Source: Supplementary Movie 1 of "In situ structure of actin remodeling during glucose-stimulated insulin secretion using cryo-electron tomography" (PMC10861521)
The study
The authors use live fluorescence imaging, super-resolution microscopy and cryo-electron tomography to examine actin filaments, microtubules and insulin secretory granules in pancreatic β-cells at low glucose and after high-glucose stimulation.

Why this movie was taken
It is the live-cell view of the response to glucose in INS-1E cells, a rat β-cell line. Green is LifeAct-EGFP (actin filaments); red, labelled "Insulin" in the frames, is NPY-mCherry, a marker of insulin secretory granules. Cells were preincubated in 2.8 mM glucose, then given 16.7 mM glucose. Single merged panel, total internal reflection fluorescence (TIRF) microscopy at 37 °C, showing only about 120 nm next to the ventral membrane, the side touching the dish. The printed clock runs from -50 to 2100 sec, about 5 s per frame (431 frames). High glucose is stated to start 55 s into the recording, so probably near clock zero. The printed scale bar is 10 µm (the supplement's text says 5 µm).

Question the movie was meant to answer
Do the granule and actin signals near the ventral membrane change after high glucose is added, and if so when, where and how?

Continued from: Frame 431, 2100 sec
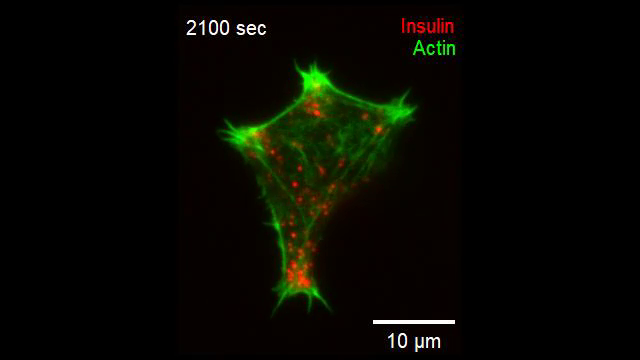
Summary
In β-cells generally, glucose metabolism triggers calcium entry and granule fusion, and cortical actin is thought both to restrain and to support granule supply. This INS-1E cell begins with NPY-mCherry granules crowded in three corners and scattered among straight LifeAct bundles. From about 30 s the left-hand corner gains granules, reaching roughly one and a half times its resting level by 250 s, while the upper corner's cluster disperses and then refills. At 415-455 s small granules line up in a file about 5 µm long across the interior. Between 320 and 460 s the margin beside the granule-poor corner spreads nearly 1 µm on a looser actin mesh, and long interior bundles thin by 740 s. Some strands re-form from 800 s, so remodelling is partly reversible. The left-hand corner loses its gain after 600 s and is below its starting level by 855 s; by 1300 s granules form rows along the narrow extension. One stretch of the loosened margin draws back about 0.7 µm by 1815 s and returns by 1870-1900 s. At 2100 s, more granules occupy the lower interior and neck, and a finer actin mesh replaces several interior bundles. The concave edges and actin-rich corners persist throughout.

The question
The movie answers this partly. Both signals change after glucose is added, mainly in where they are. Granules redistribute within the first two minutes, with sites gaining and losing at different times; the neck's signal about doubles by the end. Actin changes more slowly and locally, in the interior and along one margin, by fraying, spreading and rebundling. Summed granule signal falls by about a quarter by 855 s, stays level until about 1650 s and ends a third below rest; LifeAct drifts down by a quarter. The number of puncta barely changes, and a bright spot that stays in one place dims about as much, so bleaching could account for the totals, but net granule loss is not excluded. Fusion is neither resolved nor excluded: in other β-cell work most submembrane granules stayed less than 1 s (PMC9478610), far shorter than the 5 s between frames, so granule identities between frames are also uncertain. In INS-1 cells, others saw more microtubule-based directed granule motion after glucose without gross actin rearrangement (PMC4195697), which agrees with the mainly local actin changes here. With one cell, a 50 s baseline and no low-glucose control, the movie cannot attribute these changes to glucose.

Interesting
One corner stays nearly granule-free in every frame shown, despite dense actin like that of its neighbours. It may lack microtubule delivery or granule-capture proteins. The asymmetry is clear in this cell, its cause a guess; labelling microtubules and docking proteins such as ELKS across many cells would test it.

A bright granule spot lies within roughly 1 µm of the same place in the lower-left interior, from -50 to 2100 s. This could be a long-lived tethering site, or a location repeatedly refilled. I am fairly sure of the recurring position, but not of granule identity; photoconverting granules there would distinguish retention from replacement.

Granules form lines twice: a curved file across the interior at 415-455 s, with no obvious actin bundle under it, and two side rows in the extension at 1300 s. Submembrane microtubules, which in β-cells are thought to withdraw granules from secretion sites (PMC9305484), could guide them, though the extension's shape may simply confine its rows. I am confident of the lines, less so of tracks; fast imaging with labelled microtubules, with and without nocodazole, would test this.

